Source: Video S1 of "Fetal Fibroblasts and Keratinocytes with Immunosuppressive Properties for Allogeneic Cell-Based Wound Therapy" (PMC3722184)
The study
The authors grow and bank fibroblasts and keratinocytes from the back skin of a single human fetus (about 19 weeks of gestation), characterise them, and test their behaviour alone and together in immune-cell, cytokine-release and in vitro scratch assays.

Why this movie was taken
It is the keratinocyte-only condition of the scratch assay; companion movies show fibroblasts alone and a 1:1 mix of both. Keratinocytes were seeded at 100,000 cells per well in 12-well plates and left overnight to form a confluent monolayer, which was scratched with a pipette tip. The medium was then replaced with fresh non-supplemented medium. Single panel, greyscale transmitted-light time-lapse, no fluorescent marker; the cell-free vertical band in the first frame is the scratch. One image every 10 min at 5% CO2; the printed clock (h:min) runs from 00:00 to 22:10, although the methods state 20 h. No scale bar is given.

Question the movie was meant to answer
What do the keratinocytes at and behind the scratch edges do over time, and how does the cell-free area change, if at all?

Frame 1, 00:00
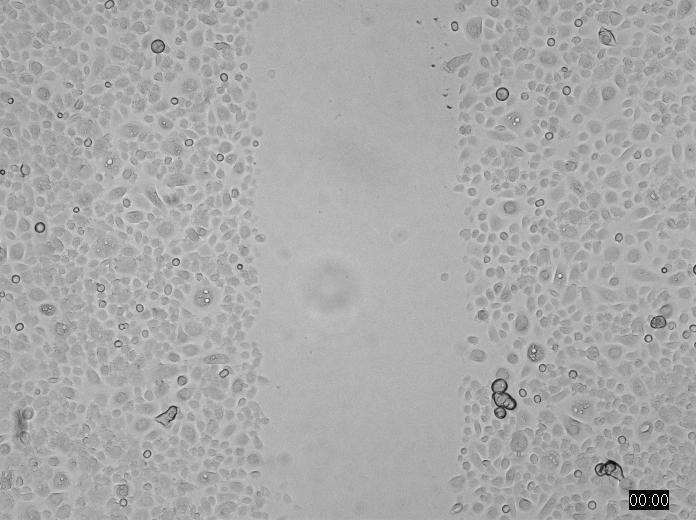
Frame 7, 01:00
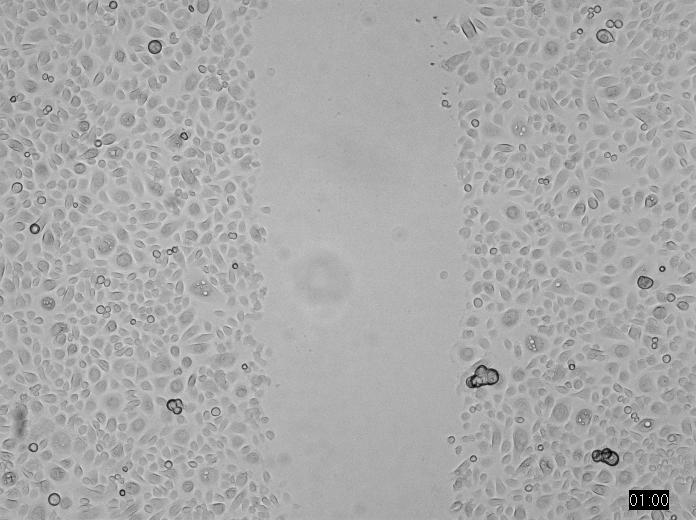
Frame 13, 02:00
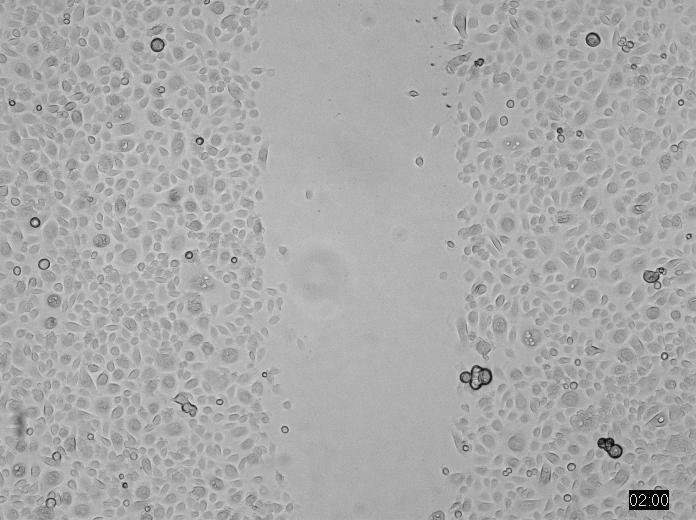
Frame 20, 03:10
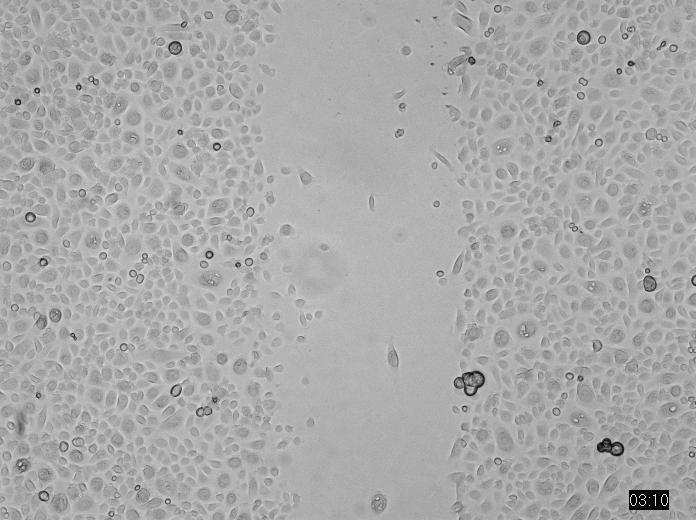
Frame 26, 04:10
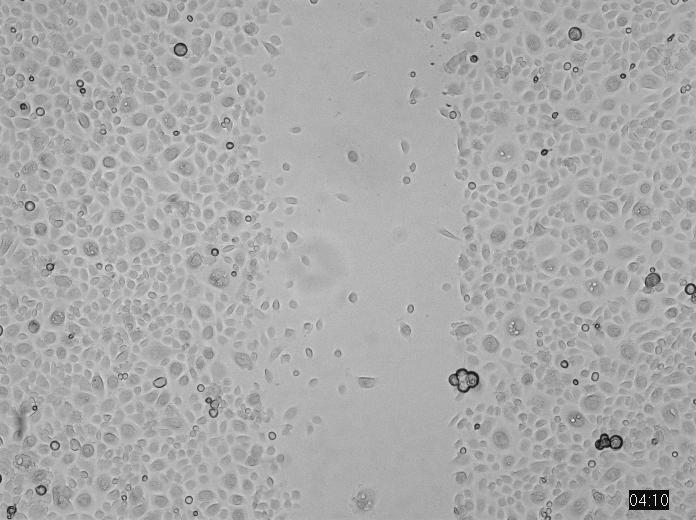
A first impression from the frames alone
Both sheets flow toward the gap for about 7-8 h, then stop, while the margins hardly move. Seen: embedded landmark cells are displaced inward on opposite sides. The right vacuolated cell moves by about a fifth of the gap's width, the right clump by about a quarter, the left vacuolated cell by about a seventh and the left doublet by about a third. These are estimates by eye. Most of this ends by about 07:20-08:40, after which the left doublet and the vacuolated cells keep nearly the same distance from the gap for hours. Opposite directions argue against stage drift. Inference: the wound does recruit tissue-scale movement, but the inflow is absorbed by single cells leaving and by packing at the edge, so margin position hides it. The stop could reflect falling traction, used-up growth factors or rising edge density. The notes treat the sheets as almost static and do not describe this phase.

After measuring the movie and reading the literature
Skin cell sheets drift into scratch, then slow
In one filmed scratch, cells in the sheets on both sides drifted toward the gap fastest in the first few hours and then about three times more slowly, while cell movement in general roughly halved; the drift did not stop, and the left edge did advance.

When a keratinocyte sheet is scratched, cells behind the edge usually move toward the free space. The first reader saw this from a few landmark cells and claimed that it lasts 7-8 h and then stops while the margins hardly move. The early inflow is there. The stop is not, and only the right margin is nearly fixed.

The movement is not drift: plate specks hold still to 1-2 px in x, and the sheets move in opposite directions. At 0-4 h, 19 of 20 non-overlapping edge rows move inward. Four of six followed landmarks moved in by 15-55 px by 8 h; two did not. Unselected cells moved about half as far as the four. The flow is strongest near the gap, although tracked cells deep on the right also crept inward.

Near the edge, inflow falls from 2.5 px/h to 1.25 and then to 0.8-0.9, with intervals that exclude zero to the end. 14 of 20 rows are slower after 8 h. A step down fits somewhat better than a smooth decay, but to a lower speed, not to rest. The left margin advances about 34 px by 8 h and 66 px by 22 h, the right about 14 px.

Why does it slow? Cell speed falls over the same hours, near the edge and deep alike. I first read this as one cause. Their hourly correlation is mostly shared trend: it drops from 0.89 to 0.40 on differences and to -0.20 after 8 h. Both decline; that one drives the other is not shown. Packing cannot explain the left side, where counts fall slightly, but the right edge gains about 13% by 8 h, so a small part there is possible. Growth-factor loss and traction are untested, without unwounded or replenished wells. Flux from the sheets accounts for about half of the cells gained in the gap, 53 of 99 by 8 h.

The pattern repeats in the one co-culture movie, though its vertical control is unclean early, and is absent from the one fibroblast movie.

The source paper gives wound coverage only, 9% at 5 h and 35% at 20 h, with stills and bars in Figure 5; no supplement treats it. Depth-graded movement behind an epithelial edge, flow of scratched keratinocytes and decelerating closure are published. What is left is a new example in fetal cells, and a caution that edge position alone understates movement inside the sheet.

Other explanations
Stage drift: rejected; opposite signs and plate specks steady in x to 1-2 px.
Hand-picked landmarks: partly true, about 90% that choice inflated the size. Population means over 8 h are about half of the four moving landmarks, and 2 of 6 did not move in. The sign survives in 19 of 20 rows at 0-4 h.
A true arrest at 7-8 h: not supported in the keratinocyte movie; late intervals exclude zero. A step down to a slower non-zero flow is not excluded. The co-culture comes near to stopping at 15-22 h (0.25 [-0.07, 0.54]).
Packing at the edge: weak support, right side only. Right edge counts rise 133, 146, 151 by 8 h (about 13%), then 147-156; left edge counts fall slightly, 161 to 158 to 152. The left side slows without packing. About 15%, as a part cause on the right. Counts come from one blob detector.
Loss of traction or of growth factors: compatible and untested. The medium was non-supplemented.
Passive relaxation of the sheet after scratching: could add to the first hours; no tension test exists. About 10%.

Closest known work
PMC3167843 (opened), nearest: mammary epithelial cells tracked by distance from a scratched or enzymatically cleared edge; front and rear cells move toward the wound, speed and straightness fall with distance, with a fast then a slower phase. Differs: mouse line, early phase is spreading at the edge.
PMC7991799 (opened): wound closure decelerates in HaCaT and other lines within 12 h. Differs: edge position, not flow in the sheet.
PMC11023636 (opened): PIV in scratched keratinocyte monolayers shows flow toward the margin. Differs: Piezo1 mouse cells; no decay in time in the passages read.
PMC7246951 (opened): primary human keratinocytes at a scratch edge shift to lower speed by 15-20 h in controls. Differs: edge cells only.
PMC5990758 (opened): MDCK velocity depends on density. Differs: here left density is level while flow slows.
PMC13290391 (opened): HaCaT sheets move slower without HB-EGF. PMC9371707 (opened): serum-depleted HaCaT sheets are nearly still until serum returns. Both make factor loss plausible; neither tests this.
PMC7723264 (abstract only): independently migrating keratinocytes in mouse scratch wounds.
Left as new: the time course of inflow inside a human fetal keratinocyte sheet, and its repeat in one co-culture movie.

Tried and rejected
Whole-side phase correlation: dominated by vertical jitter, not used for flow. Left streak as a plate mark: dropped, fixed to the optics. PIV at 20-min lag gave peaks outside the cell range in the sparse gap, so gap columns were not used and 10-min lag was preferred. Right clump tracking failed after one step. The tracked subset kept only 146 of 671 cells in the first 4 h, so it only checks the velocity field. A shared cause for falling inflow and falling speed was tested by differencing and by the late window, and was not supported by either. Counts in the first half hour were low because detection changed, so 1-1.5 h is the density baseline; the gap count at 0.5 h may be low for the same reason.

